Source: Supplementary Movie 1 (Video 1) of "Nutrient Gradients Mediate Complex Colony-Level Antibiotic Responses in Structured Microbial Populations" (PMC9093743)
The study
The authors grow dense, biofilm-like microcolonies of tetracycline-resistant E. coli in a microfluidic device and film their growth and resistance-gene expression under controlled drug regimens. Tetracycline inhibits translation; TetA is the efflux pump that exports it, and TetR represses both tetA and its own gene.

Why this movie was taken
It shows one colony in one trap through the whole regimen: tetracycline (100 µg/ml) windows of 5, 10, 20 and 60 min, delivered every 2 h, then a 12 h exposure. Phase contrast with fluorescence overlay, 37 °C. Inside the trap, red is the TetA reporter (mCherry) and green (looks teal here) the TetR reporter (GFP). The reporters are stable, so signal reflects accumulation and dilution by growth. The trap is 100 µm wide, 170 µm deep and 1.65 µm thick, one cell layer, open only at the top to the medium channel. Red in that channel is a dye; the movie legend says drug is present when it is absent, though the methods say dye was added to drug medium. Printed clock: 0.1 to 37.3 h.

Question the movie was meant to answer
How do growth and TetA and TetR signals vary with depth and time as drug comes and goes?

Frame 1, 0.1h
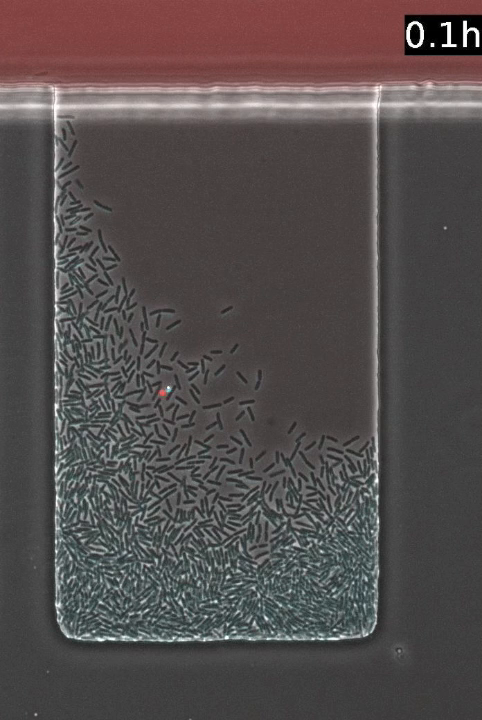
This is a single-layer *E. coli* colony whose food and drug both arrive from the channel at the trap's open end. Cells nearer the opening consume nutrients first, so a filled trap should develop a growth gradient, fast at the mouth and slow at the closed end. Without drug, TetR represses both tetA and its own gene. Tetracycline entering a cell binds TetR and releases both promoters, but it also blocks the ribosomes needed to make the pump, so survival is a race between TetA synthesis and translation arrest. A small drug should diffuse across 170 µm in about a minute, so depth differences in response may owe more to cell physiology than to late arrival. Lengthening exposures will test this.

The colony is still filling its trap. Cells are tightly packed at the closed end and climb one side wall, while loosely spaced rods border an empty region toward the mouth. The TetA reporter is essentially absent, consistent with repression; one isolated bright spot is probably debris or an abnormal cell. The TetR reporter is faint and strongest in the packed depths, perhaps because slower growth dilutes it less, though dense packing also adds signal. Dye in the channel indicates drug-free medium, if the legend is right, which the uninduced cells support but cannot prove this early.

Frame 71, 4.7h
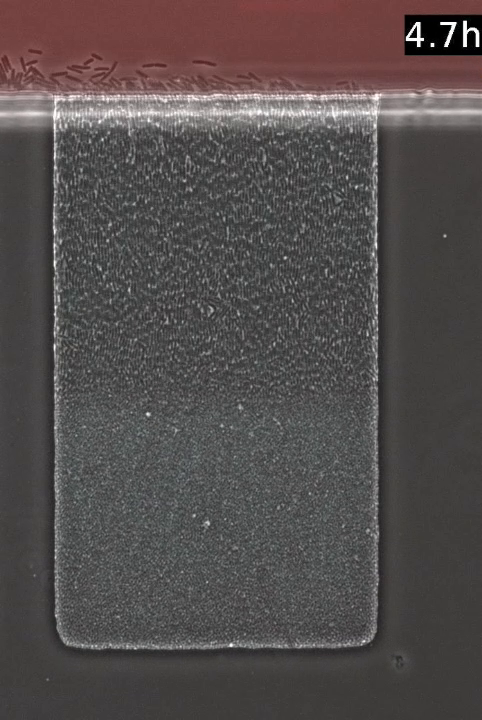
The colony fills the trap by 1.6 h and then behaves like a column pushed from within: dividing cells press against three walls and one another, so their rods line up toward the mouth and surplus cells spill into the channel. Expulsion probably balances growth from here on.

By 2.4 h the colony has split into two layers that hold their positions through 4.7 h. Coarse, aligned rods fill roughly the upper half; below lies a fine-grained zone of apparently much smaller cells. The cells above probably use up a key nutrient, leaving those below to shrink by dividing with little growth. The fixed boundary suggests that supply and consumption balance there.

The TetR reporter becomes a faint band just below the boundary, then fades. Slow dilution fits that band, but the dimming of the deepest cells weakens it as the whole explanation; low oxygen or acidity affecting GFP are possibilities. The TetA reporter stays dark while dye is present, supporting the legend and continued repression.

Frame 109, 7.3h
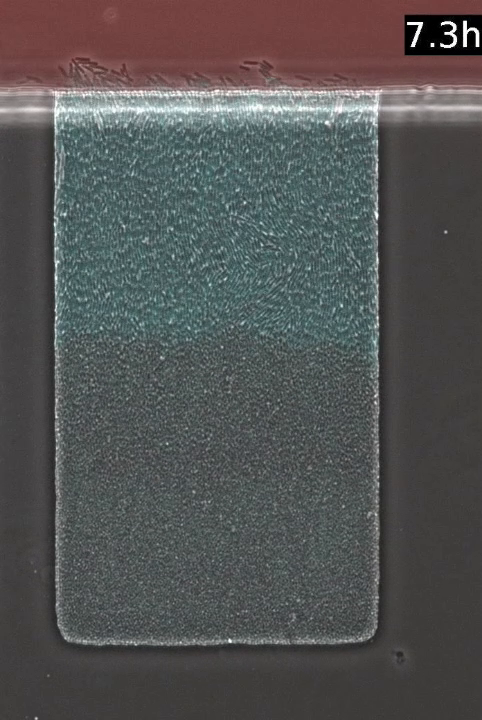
The growing cells have switched on the resistance circuit in answer to the first tetracycline pulse. Dye leaves the channel for about 5 min near 6.6 h. The TetR reporter starts rising in the upper layer some 15 min later, is plain throughout it by 6.9 h and strong by 7.3 h, so translation there was not blocked for long. Growth did slow: the gradient of outward speed gives a doubling time that lengthens from about 23 to 35 min.

The signal drops sharply at the growth boundary, but the cells far beneath are not silent. From about 7.0 h the deepest ones brighten slightly in TetR reporter without moving, almost as early as the cells above. Drug therefore probably reaches them, and they lack resources for strong synthesis, although low oxygen could also slow GFP maturation. No distinct TetA tint appears yet.

The induced layer's lower edge moves from about 90 to 77 µm from the mouth, and rods just above it swirl out of alignment. Cells at 95–115 µm, almost still before, now move outward, so growth below is pushing the edge up; the growth zone is not shrinking. Drug-slowed upper cells probably let nutrients penetrate.

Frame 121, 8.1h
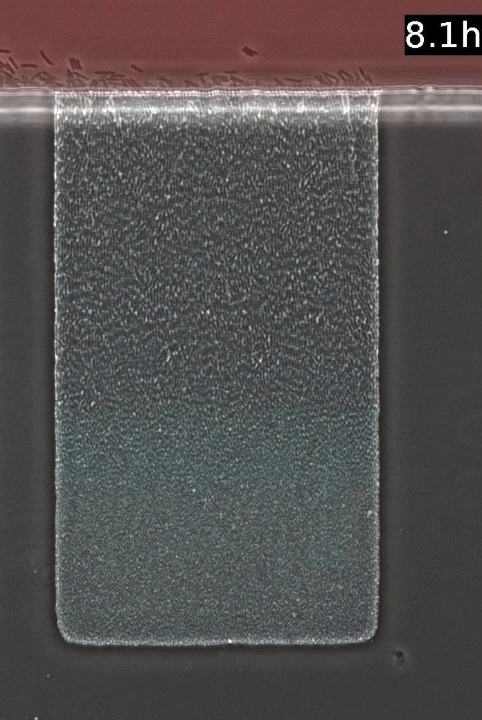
The colony is replacing its induced front with cells from below. The TetR-marked cells' lower edge, about 77 µm from the mouth at 7.3 h, rises to roughly 60 µm by 7.5 h, carrying the swirled rods with it; the signal is nearly gone by 8.1 h. Fine-grained cells down to about 115 µm enlarge into rods and, as they grow, push the marked cells out. This fits drug-slowed upper cells letting nutrients reach the dormant zone. Dilution by division probably helps, since doubling is back near 23 min by 8.1 h, and drug removal plus accumulated TetR should have restored repression.

By 7.8 h the growth boundary has re-formed about 100 µm deep and then holds. Cells below it now carry moderate TetR signal, brightest just under the boundary. It has climbed steadily in the deepest cells since about 7.0 h, so slow synthesis in starved cells is the simplest reading; slow growth would then retain it.

No distinct TetA tint appears, but the mCherry channel in the induced layer rises by about a quarter as much as TetR and peaks some 10–15 min later, possibly weak TetA reporter. The next pulse will meet mostly unmarked cells near the mouth.

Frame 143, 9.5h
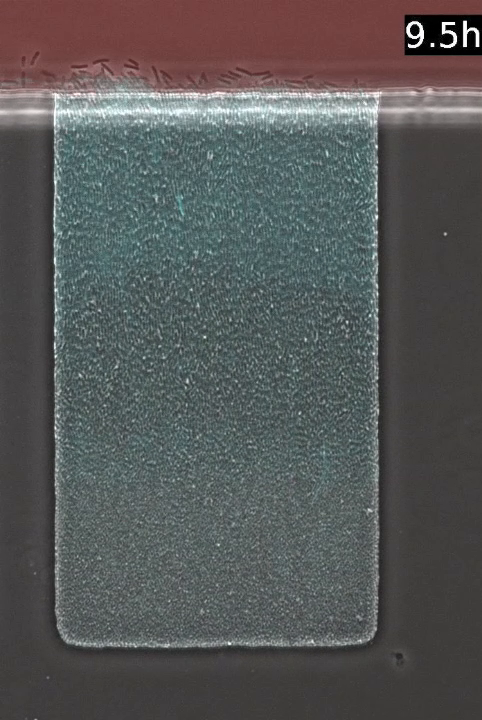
The second drug pulse sets off the same sequence. The dye drops out of the channel at 8.5 h, about two hours after the first pulse, and returns within about 12 min. The TetR reporter is still dark at 8.8 h but fills the growing layer by 9.1 h, again trailing the dye loss, which strongly supports dye absence meaning drug. The lag probably combines drug entry, slowed translation and GFP maturation. Doubling lengthens to 35–40 min and then recovers.

The induced layer is driven out by growth from beneath: its lower edge rises from about 84 to 58 µm from the mouth between 9.1 and 9.5 h, and marked cells spill into the channel. Fine-grained cells become moving rods down to about 115 µm, no deeper than after the 5-min pulse, so doubling the exposure to 10 min did not clearly extend the awakening.

These waking cells gain TetR signal after the dye has returned. Retained drug with renewed synthesis, or oxygen-dependent GFP maturation, could explain this. No distinct TetA tint appears, though the mCherry channel again rises slightly with the response.

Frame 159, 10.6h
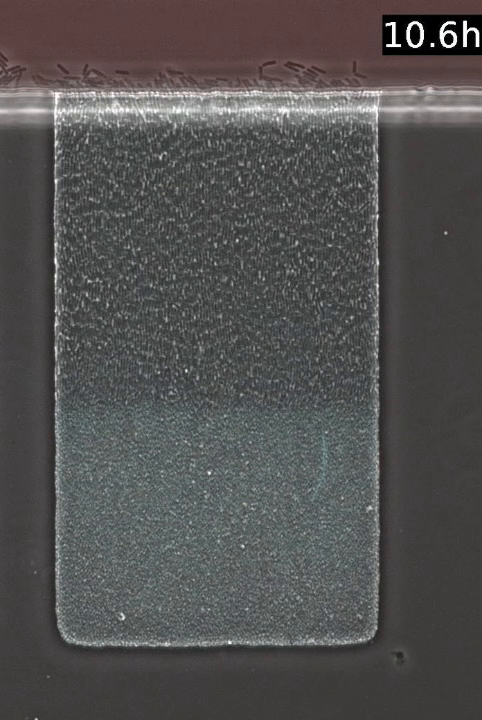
The upper cells have flushed out the second response and restored the steady growth profile just as the third pulse begins. A TetR-bright lineage is carried from about 34 to 8 µm from the mouth between 9.5 and 9.7 h. The gradient of outward speed gives a doubling time near 24 min. Growth at this rate can explain the clearance, both by expelling marked cells and by diluting the TetR reporter in those that remain; the upper layer is nearly dark by 10.3 h.

As the layer regains full consumption, cells at 100–120 µm become fine-grained again and retain their signal in a static band, where another bright file barely moves. The boundary settles near 97 µm, so the deeper awakening was temporary.

Still deeper cells, which never moved, also gain TetR signal, from about 9 h until the boundary re-forms near 10 h, and then level off. That timing fits a burst of slow synthesis while upper consumption was reduced, but oxygen admitted for GFP maturation would have the same timing. No distinct TetA tint is visible. The dye has dropped again by 10.5 h, about two hours after the last pulse, indicating drug arriving.

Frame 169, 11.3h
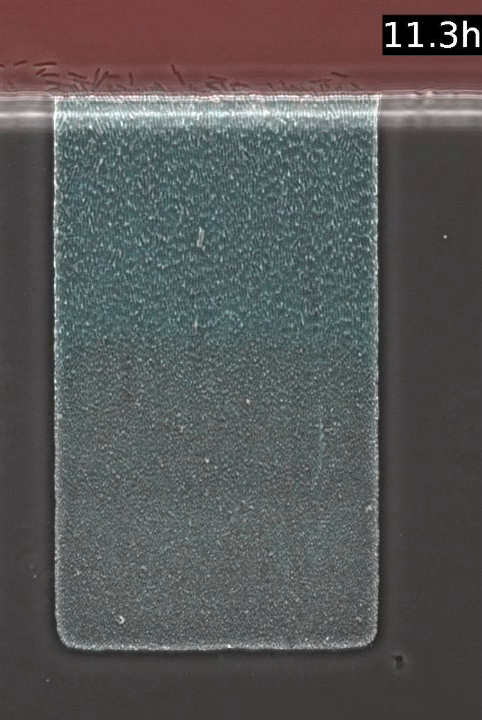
The colony is answering its third pulse, and the longer exposure slows the active cells without stopping them from making protein or moving outward. Dye stays low until 10.8 h and returns by 10.9 h, which fits the 20-min window. The TetR reporter rises mostly after drug removal and is strong throughout the upper layer by 11.3 h; no distinct TetA tint is visible.

The speed gradient in the upper layer falls to a doubling time near 50 min, from about 23 min before the pulse. Meanwhile cells at 95–120 µm, almost static before, move outward and enlarge. The marked layer's lower edge rises from about 98 to 76 µm from the mouth, and a bright cell cluster is carried from about 71 to 42 µm between 10.8 and 11.3 h. Growth is thus shared downward while the front is restrained, as expected if slowed consumption above lets nutrients through.

The old TetR band dims slightly where its cells enlarge, between about 100 and 125 µm, and not in the still cells deeper than that. Dilution by renewed growth therefore explains it.

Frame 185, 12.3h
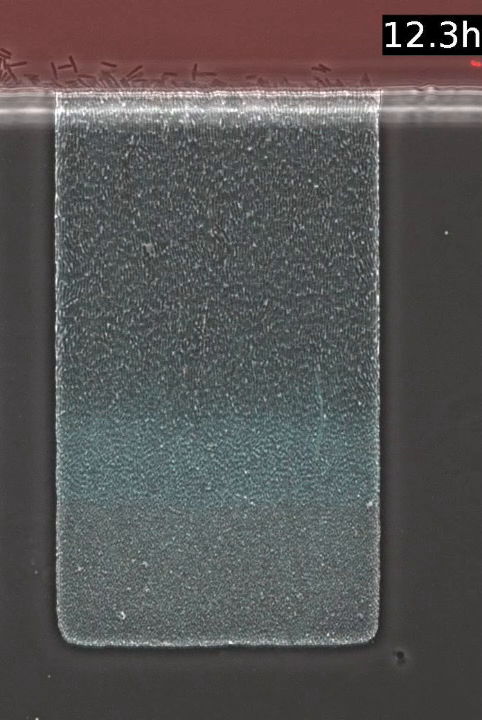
The colony has recovered from the third pulse to full growth and is flushing out its marked cells. One bright cell travels from about 44 to 12 µm from the mouth between 11.3 and 11.6 h, roughly twice the speed of the bright cluster during the previous half hour. Cells near the mouth move faster than those deeper in the marked layer, so the induced cells are themselves elongating: their doubling time is near 30 min at first and near 23 min by 12 h. By 12.0 h that layer is gone. Their replacements carry only faint TetR signal, which fades by 12.3 h, as expected from dilution after repression returns.

Awakened cells between about 100 and 127 µm brighten well after drug removal, forming a sharp, static band by 12.0 h. Here resumed synthesis or GFP maturation probably outpaced dilution as growth stalled again. Cells below gain less, which suggests that the late response needs resources reaching that depth. Awakening reached about 115 µm after both the 5- and 10-min pulses and about 120 µm after 20 min, so exposure sets its depth only loosely. No distinct TetA tint is visible inside the trap.

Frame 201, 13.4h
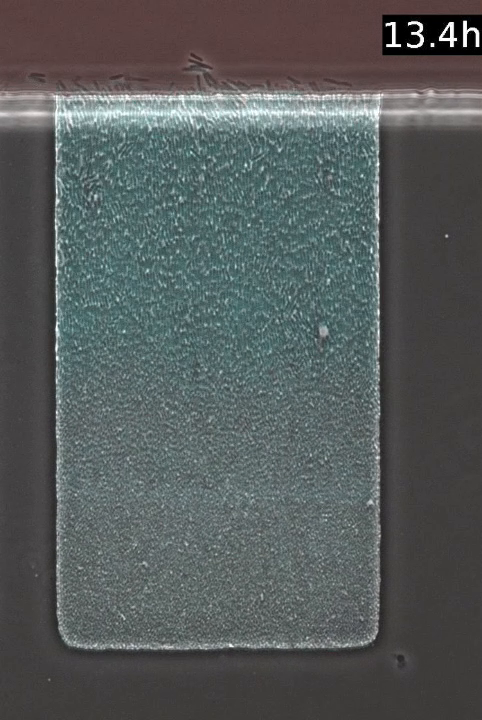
The growing cells are switching on the resistance circuit while the fourth pulse is still running. Dye is low by 12.5 h and stays low, fitting the 60-min window. The TetR reporter appears throughout the upper layer by 12.9 h and keeps strengthening to 13.4 h, so translation continues in tetracycline. Its rise after earlier removals therefore probably reflected the response lag, not a need for drug to leave.

The marked layer's lower edge retreats from about 96 to 83 µm between 12.9 and 13.4 h, roughly half the earlier pace. The upper layer's doubling time lengthens from about 23 to 50 min as cells below, down to about 120 µm, resume outward growth, but persistent drug probably restrains both.

The old TetR band loses its contrast by 13.4 h, but little of its reporter: TetR brightness falls only slightly, near the band's upper part, where cells have begun to move and dilute it. The band stands out less mainly because the layer above has brightened. No distinct TetA tint appears inside the colony, though the mCherry channel creeps up in the band and in the induced layer, possibly a weak early TetA signal.

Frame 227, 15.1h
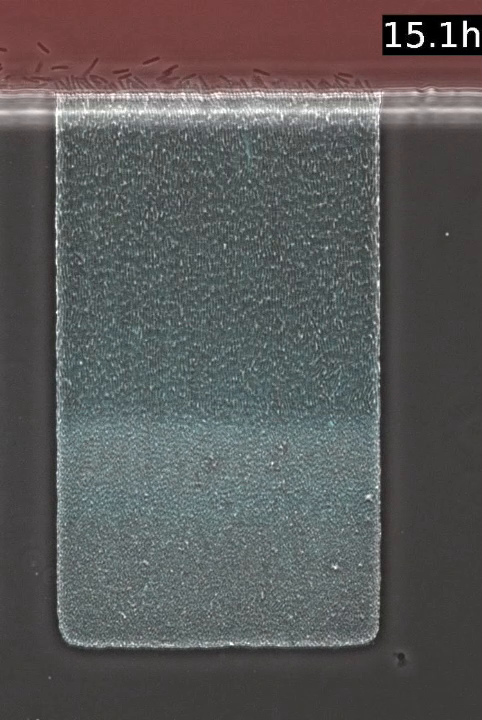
Removing the drug releases the colony from its partial brake, and cells grown from the awakened zone replace the front that met the fourth pulse. Dye is back by 13.6 h; the marked layer's lower edge then moves from about 68 to 42 µm from the mouth by 14.0 h and is essentially out by 14.3 h. Growth recovers from a doubling time near 50 min late in the pulse to about 35 min just after removal and 25 min by 14.2 h, supporting restraint by persistent drug.

The replacements carry moderate TetR signal throughout, probably made as they awoke, and dilute it by 15.1 h. Below, the late TetR band forms by 14.3–14.5 h, and the growth boundary re-forms near 101 µm by 14.9 h, stranding it. The band reaches about 131 µm, barely deeper than after 20 min of drug, so awakening may be nearing a limit, perhaps because awakened cells consume the nutrients themselves. Cells beneath brighten only slightly.

From about 14.7 h the TetA reporter begins to build in the stranded band, and by 15.1 h it is just visible as a change of tint, while the fast-growing cells above show at most a trace.

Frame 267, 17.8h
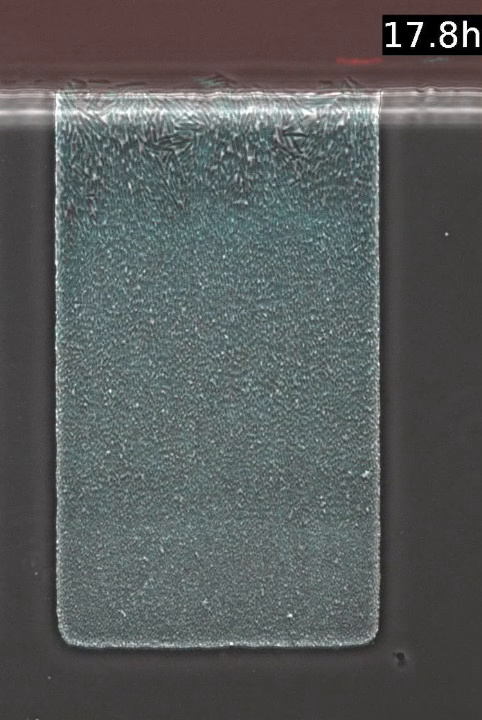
The colony shows its first clear TetA signal, in the cells awakened by the fourth pulse. By 16.2 h cells 97–124 µm deep carry strong TetA reporter, made visible well after that drug was removed, in a layer that has stopped moving. In other E. coli, mCherry takes about 70 min to mature against about 5 min for GFP (PMC3796512), so late appearance in cells that no longer dilute it is expected; fast-growing cells lose most of theirs first. Their TetR signal falls only by about a quarter, perhaps by bleaching or altered GFP brightness.

The long exposure begins by 16.5 h, as the dye drops. The upper cells start making TetR reporter by 16.7 h, but their doubling time lengthens from about 23 to 60 min, and gaps with disordered, unusually large rods appear near the mouth, probably from damage, lysis or uneven growth. From below, the TetA-marked cells enlarge and push outward: their leading edge rises from about 89 to 75 µm from the mouth by 17.3 h. Their signal spreads and weakens until, by 17.8 h, it no longer stands out against TetR, consistent with dilution, as finer cells reach about 36 µm. Drug has not stopped their growth.

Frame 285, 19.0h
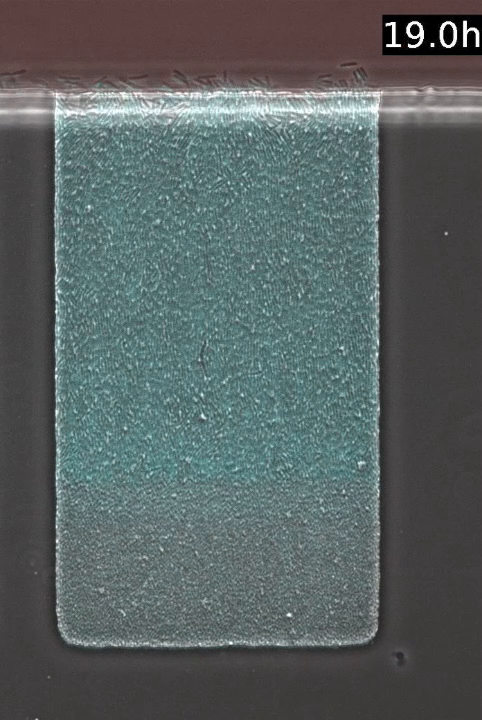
The colony has become fully populated by cells growing in sustained tetracycline, since the dye stays low throughout. The disordered, weakly marked rods that met the drug at full growth rate, perhaps losers of the race to make pump, are pushed out: their lower edge moves from about 37 to 13 µm from the mouth by 18.2 h, and only remnants last to 18.6 h. Their replacements enlarge from fine-grained cells into aligned rods. The gradient of outward speed, followed also by a dark file carried from about 100 to 80 µm between 18.4 and 19.0 h, gives a doubling time near 32 min, against about 60 min early in the exposure, so these cells have probably adapted.

The TetR reporter brightens despite this growth, so synthesis outpaces dilution, as expected if drug keeps the promoters open. Its edge sharpens near 119 µm, deeper than the drug-free 100 µm, consistent with modestly reduced nutrient consumption above. Fine-grained cells at 119–131 µm hold weaker signal, and deeper ones brighten very slightly. No distinct TetA tint remains, but the mCherry channel in the growing layer stays above its uninduced level, so a weak TetA signal is probably masked by TetR.

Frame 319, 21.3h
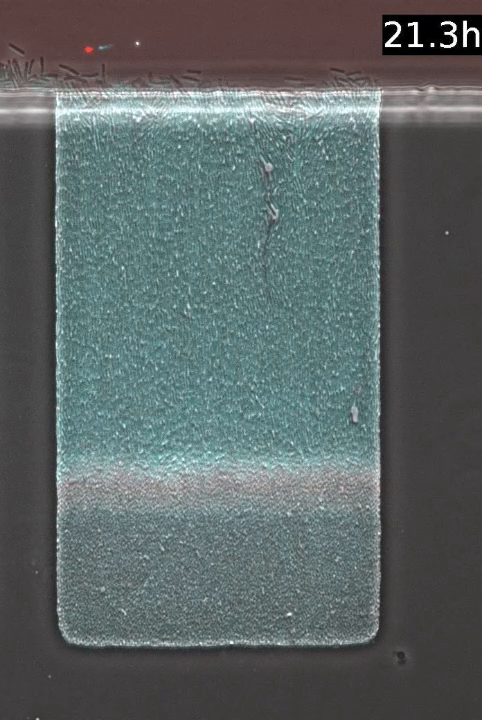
The colony approaches a steady state in continuous tetracycline, with resistant growth above and stalled cells below. TetR signal in the growing layer changes little, so synthesis now roughly balances dilution. A dark file stretches as it advances: its leading end travels from about 78 to 28 µm from the mouth between 20.1 and 20.9 h. The speed gradient across the layer gives a doubling time near 28 min, still shortening. Swollen, pale bodies in that file by 21.3 h, and another near the side wall, are probably damaged cells.

TetA signal builds in cells at about 114–129 µm, faint by 20.1 h and clear by 21.3 h. TetR does not fade there: its brightness rises over the same interval, and the tint shifts only because TetA is added on top. Both reporters therefore accumulate together where growth no longer dilutes them, with slow-maturing mCherry trailing. Growing cells probably carry a weak TetA signal too: the mCherry channel there sits above its drug-free level, by about a third of the TetR rise, with unchanged cell texture. The growth edge softens and shifts slightly mouthward, stranding more cells. The deepest cells stay nearly constant in TetR brightness and do not enlarge.

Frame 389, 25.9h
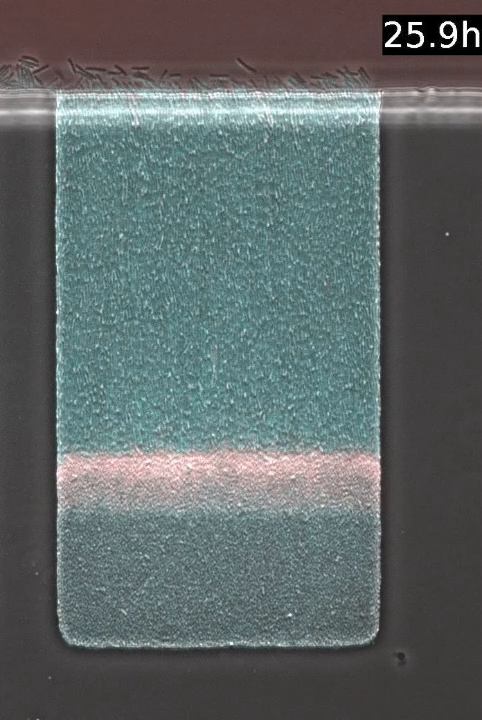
The colony now reaches a stable division of states in continuous tetracycline: resistant cells grow above, while just beneath them stalled cells store both reporters. TetA signal there strengthens from 21.3 to about 23.6 h, then changes little; TetR brightness in the same cells is also the highest in the colony, roughly double that of the growing layer, and holds steady. Meanwhile the growth edge retreats from about 115 to 110 µm by 22.8 h and holds. The newest stranded cells become brightest, probably because synthesis or mCherry maturation continues after dilution stops. The dimmer lower part of the band, ending near 129 µm, probably ran out of resources earlier.

A pale damaged body near the side wall is carried from about 99 to 80 to 20 µm from the mouth by 22.8 h. The speed gradient gives a steady doubling time near 26 min, close to the drug-free 23 min, so the pump now nearly cancels the drug's cost. Growing cells keep steady TetR signal and a weak, steady rise in the mCherry channel, as expected if TetA is made but diluted before most mCherry matures. Beneath the band, TetR brightness stays flat; those cells look more TetR-marked only because the mCherry channel dims slightly.

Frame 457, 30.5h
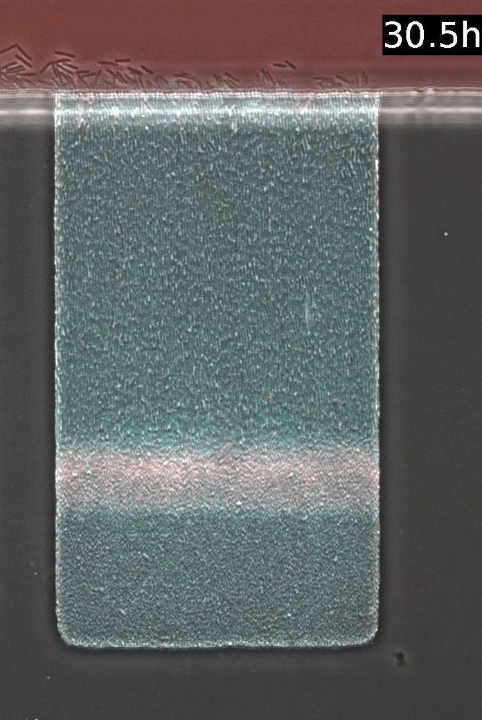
The long exposure ends, and the resistant layer switches off its response without being replaced from below. Until then the colony holds its steady state, with pale, probably damaged cells still carried out and doubling near 27 min; the growth edge creeps from about 110 to 112 µm between 26 and 28 h, eroding the newest rim of the TetA-marked band. Dye returns at 29.3 h. The TetR reporter holds for some 20–25 min, then fades across the growing layer by 30.5 h, fitting renewed repression and dilution. The weak mCherry excess in that layer falls about 15 min later than TetR, as expected for a slower-maturing TetA reporter. A TetR-bright file, probably the same lineage, moves from about 100 to 66 µm from the mouth by 30.5 h, with doubling now near 24 min.

Clearance is less complete than after short pulses, probably because even the cells feeding the outward flow were induced: no unmarked cells wait behind them. Signal stays strongest just above the boundary, where slow growth dilutes it least. No deeper awakening occurs, as expected if adapted cells were already consuming most nutrients.

The stalled, doubly marked band stays in place, its upper edge softening slightly. Cells beneath it keep a constant TetR brightness and do not enlarge.

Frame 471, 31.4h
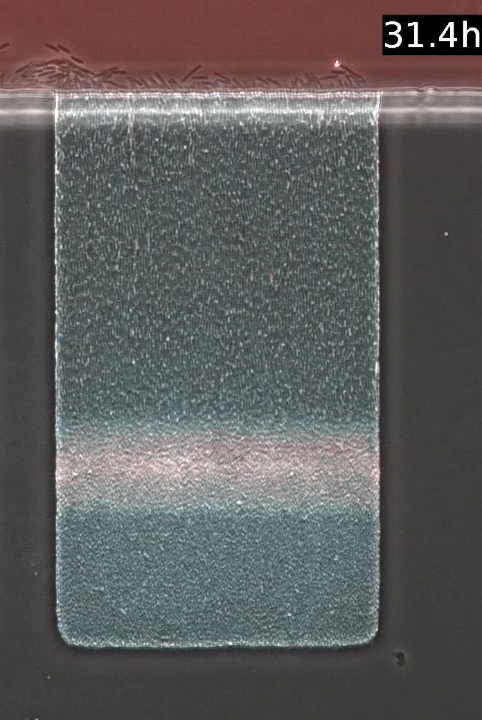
The growing cells have almost finished diluting out their response, while the stalled layer captures a fresh rim of marked cells. TetR signal falls fastest near the mouth and lingers toward the growth boundary, as expected if repression is restored everywhere but growth, and so dilution, slows with depth. The bright TetR lineage travels from about 67 to 24 µm from the mouth between 30.5 and 30.9 h, and the speed gradient gives a doubling time near 23 min, the same as before any drug. TetR halves in about 45 min, more slowly than cells double, so some synthesis or supply from slow-growing cells at the boundary probably continues.

The growth boundary retreats to about 102 µm, near its usual drug-free position. The TetR-marked fringe stranded there gains TetA signal while keeping its TetR brightness, extending the band mouthward by some 5 µm while its lower edge stays near 129 µm. Slow mCherry maturation in newly stranded cells fits, since drug has gone. One small TetA-marked spot rides the outward flow, probably a damaged or non-dividing cell.

The deepest cells do not change measurably in TetR brightness or size.

